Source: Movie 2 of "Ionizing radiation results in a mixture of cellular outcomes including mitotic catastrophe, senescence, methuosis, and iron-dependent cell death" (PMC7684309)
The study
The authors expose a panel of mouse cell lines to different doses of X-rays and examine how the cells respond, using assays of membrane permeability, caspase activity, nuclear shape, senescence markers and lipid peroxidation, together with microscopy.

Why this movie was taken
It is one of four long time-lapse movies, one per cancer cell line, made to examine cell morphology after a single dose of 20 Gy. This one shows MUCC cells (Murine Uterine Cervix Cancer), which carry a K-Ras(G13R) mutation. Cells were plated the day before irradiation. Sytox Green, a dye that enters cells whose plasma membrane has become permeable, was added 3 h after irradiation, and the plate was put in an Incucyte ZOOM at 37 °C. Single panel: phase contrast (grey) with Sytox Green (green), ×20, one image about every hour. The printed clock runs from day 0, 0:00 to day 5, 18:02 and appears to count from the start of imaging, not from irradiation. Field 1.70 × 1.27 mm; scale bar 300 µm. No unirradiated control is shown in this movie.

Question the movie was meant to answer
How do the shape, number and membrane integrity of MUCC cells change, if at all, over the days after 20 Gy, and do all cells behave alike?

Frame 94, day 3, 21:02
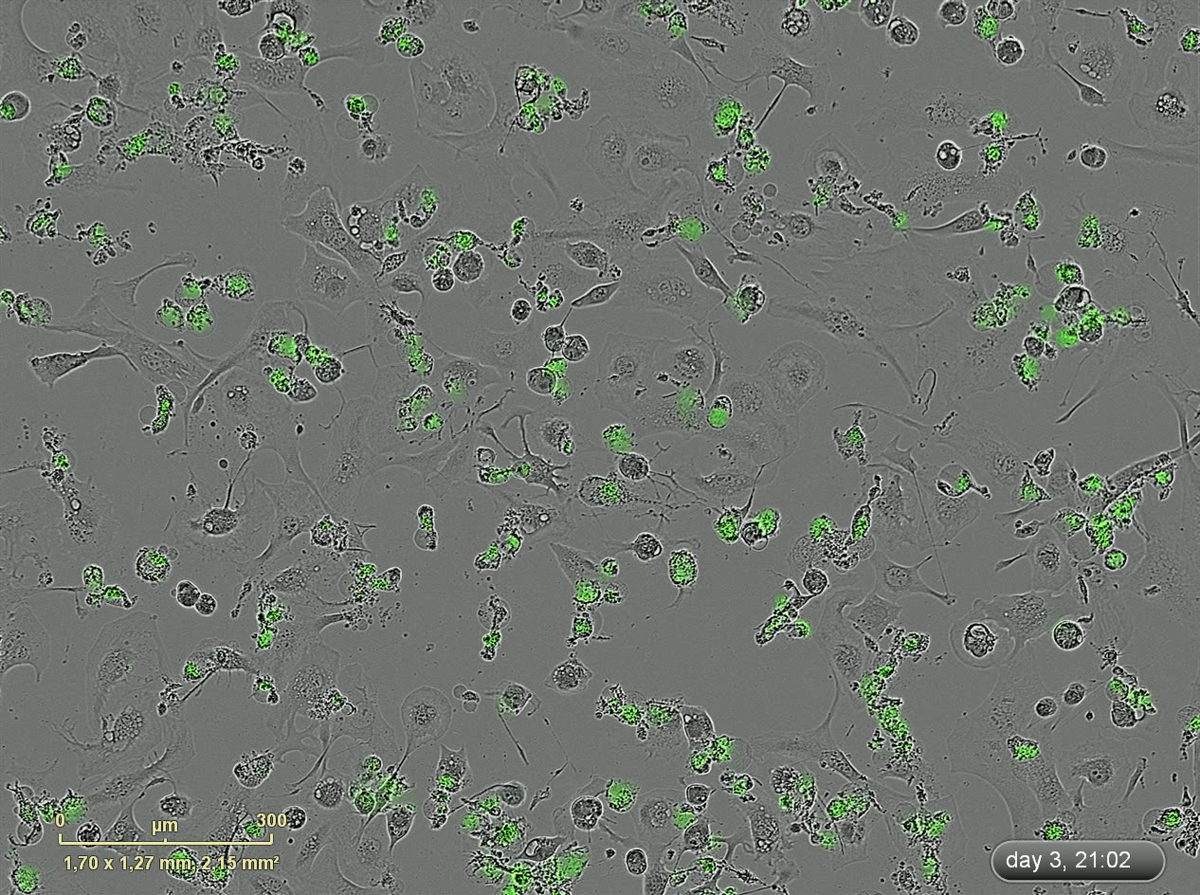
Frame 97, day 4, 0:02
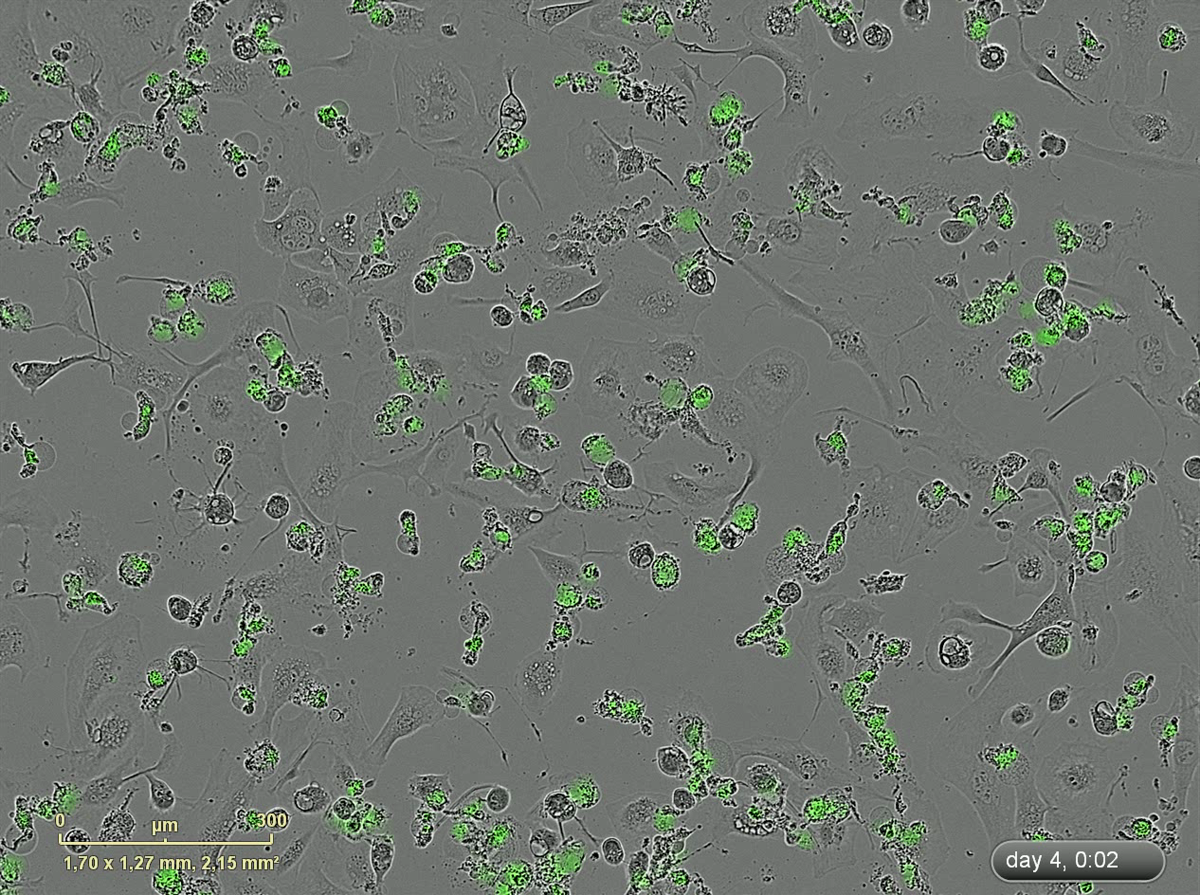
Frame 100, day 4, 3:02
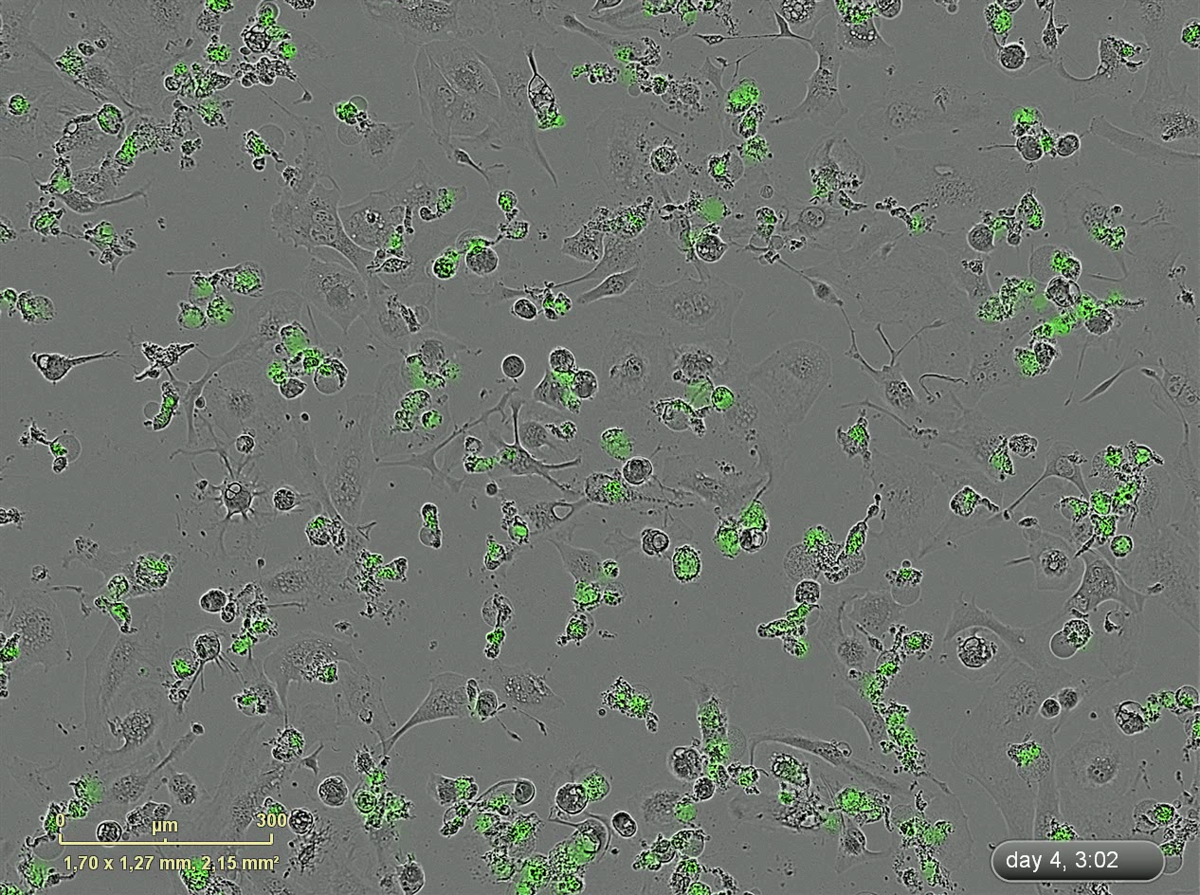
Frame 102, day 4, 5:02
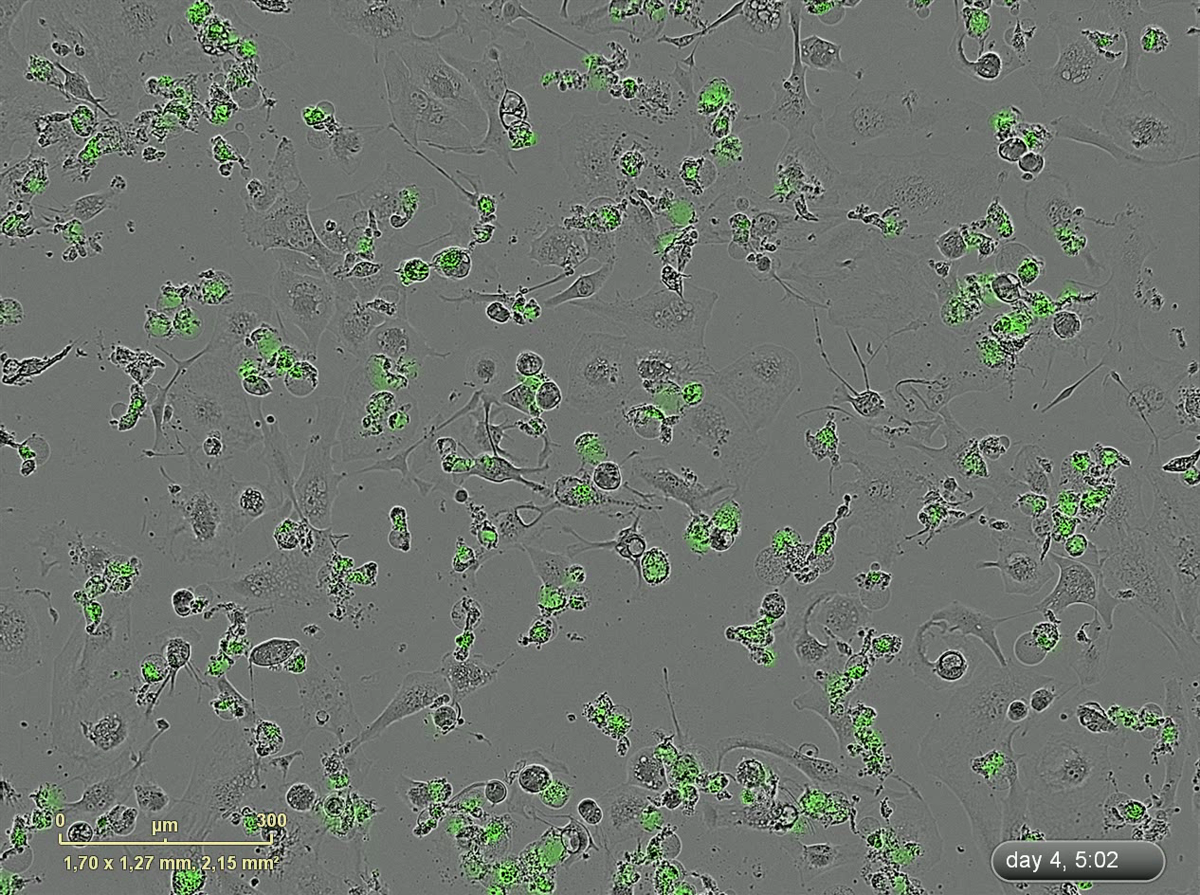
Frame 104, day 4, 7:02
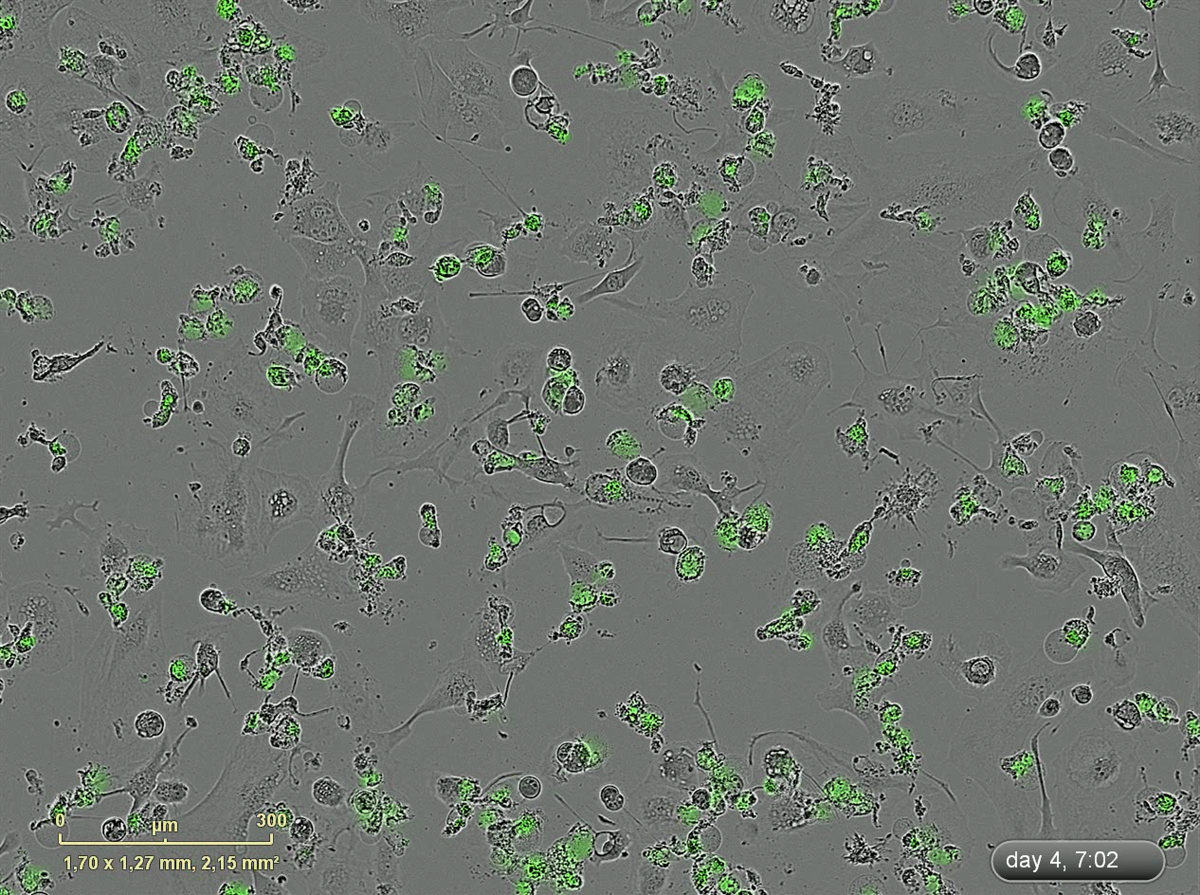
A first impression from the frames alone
A second cell seems to develop an enlarging ring-edged clear area that turns triangular, then disappears. Seen in the close-ups: a small bright-rimmed circle inside a stretched cell near day 3, 21:02 enlarges over the next ten hours into a roughly triangular clear area bounded by a thin rim at day 4, 3:02–7:02. It is no longer clear by 10:02. The notes do not describe it. Inference: the central ring may not be a freak, since two neighbouring survivors would show it within the same period. The angular outline while the cell is stretched fits an opening or a vacuole pulled by traction. Loss within about three hours would mean resealing, rupture of the thin side, or vacuole collapse.

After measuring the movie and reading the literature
Triangular clear area is probably a stretched, swelling vacuole
In one irradiated cell a clear, bubble-like space swelled for about 12 hours, became triangular, then joined a second clear space and seemed to open at the cell's edge instead of vanishing, with no dead-cell dye detected; similar bubbles are common in this movie and the paper already reports them.

First, the limits. Nothing here can show whether the clear space is enclosed by membrane or joined to the medium: there is no tracer, no depth and one frame an hour. The proposed brightness test did not decide it. There is no unirradiated movie, so radiation as cause is untested.

The flat cell does what the reader saw, up to a point. A bright spot appears in its vacuole-rich centre at frame 90. Its outline grows from 29 um2 at frame 91 to 721 um2 at frame 103, larger at 12 of 12 steps, then 623 at frame 104; it is three-sided from about frame 100. No Sytox is detected in 14 of 14 frames tested through frame 119, although stained remnants lie beside it.

The ending was misread. At frame 104 a second clear compartment lies beside the first behind a thin wall; at frame 105 the wall is gone. At frame 107, when it was said to be lost, the clear area is larger. Gaps appear in its upper edge at about frames 108-110, and by frames 111-114 that edge has a free tip.

Hole or vacuole? Its core (113.8) is near background (112.2), but vacuoles of that size in two other cells read 114.0-115.9 and the cell's own lamella 110-113, with spreads of 7-13. Against a plain vacuole, its rim at frames 100-104 is fainter than theirs, 53-59 against 31-41. The wall thinned, or the vacuole became a hole, before frame 103. For a vacuole origin, it starts as a small bright body among others inside one cell, and 11 of 12 other detector sites viewed in this movie are vacuolated cells. At 5 of those 11 a large vacuole is lost or nearly lost within one hourly frame; the focal object does not end that way. Similar vacuoles occur in 71-7 and CT26, 2 of 3 other movies.

The central cell's ring also starts beside a vacuole-like body, so it is not a freak, but for an ordinary reason: this is a vacuolating population.

The paper says so: phase-lucent vacuoles, called methuosis, are plotted for MUCC in Fig. 7d and shown in Fig. S6b. I found no account of single-vacuole fate there. A review describes coalescence and then lysis, reversible giant vacuoles are known in detached cells, and vacuole-to-channel conversion has been modelled in endothelium.

Verdict: vacuole origin 0.88; open to the medium at the end about 0.65. The outward ending is 1 of 12 vacuolated sites, one cell, and an inference. Interest is modest.

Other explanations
(1) Through-cell hole (macroaperture). From the outset about 0.08: it begins as a bright 6 um spot among vacuoles and grows over 12 h, whereas the toxin-induced tunnels in PMC5490010 reach about 10 um radius and 50% of laser-cut controls (n=6) closed by 500 s. Late conversion of the vacuole into a hole, somewhere in f98-105, about 0.4: supported by the fainter rim and core close to background, not proven.
(2) Bare substrate between two cells or crossing processes, the reader's refuter. At f91-103 the rim is closed and lies inside one cell's cytoplasm; about 0.03 for that period. It could explain the second compartment at f104.
(3) Resealing or vacuole collapse after f104. At 5 of the 11 other vacuolated sites a large vacuole is lost or nearly lost in one hourly frame (f70-71, f74-75, f86-87 at two sites with one repeat at f92-93, f93-94). Here the clear area becomes larger and persists. Unlikely.
(4) Debris, bleb or focus artefact. It moves with its cell for over 12 frames while neighbours stay sharp. Rejected.

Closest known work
Nearest: the source paper PMC7684309 (opened, passages; Figs 7, S6): same cells, dose and structures, called methuosis. Left as new: only how one vacuole ends.
PMC4329815 (opened, passages): methuosis review; phase-lucent macropinosome vacuoles coalesce and membrane integrity is finally lost; Ras-induced vacuoles said not to regurgitate to the surface. Same: swelling, coalescence. Differs: here one seems to open outward with no dye detected.
PMC11542918 (opened, passages): giant single vacuole by a macropinocytosis-like process and coalescence, reversible and pro-survival. Differs: detached, actin-disrupted cells, no radiation, breaks up into smaller vacuoles.
PMC5490010 (opened, passages): transendothelial macroapertures with an actomyosin rim. Same: ringed opening in a spread cell. Differs: toxin-triggered, smaller, resealing.
PMC9944300 (opened, passages): model of giant endothelial vacuoles; an apical pore can turn a vacuole into a transcellular channel. Differs: pressure-driven, lifetime tens of minutes.
PMC6023832 (not opened, abstract only): giant endocytic vacuoles of acinar cells can fuse with the plasma membrane or rupture inside the cell.

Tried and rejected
Brightness as proof of bare substrate: rejected, same-size vacuoles read almost the same. Automatic segmentation failed at f90 and after f104, where it leaked into background; later frames rest on viewing. The first all-movie detector run timed out. The rerun recovered the focal object at f95-103 as positive control and gave 21 tracks in MUCC, 0 in MCA205, 2 in 71-7 and 3 in CT26, with only a brightness offset for the other movies. Not all 21 tracks were viewed, and some belong to the same cell. The detector's 21 tracks do not include the central ring cell near (650,560), so it misses real cases. One search for holes through cells returned nothing relevant beyond PMC5490010.

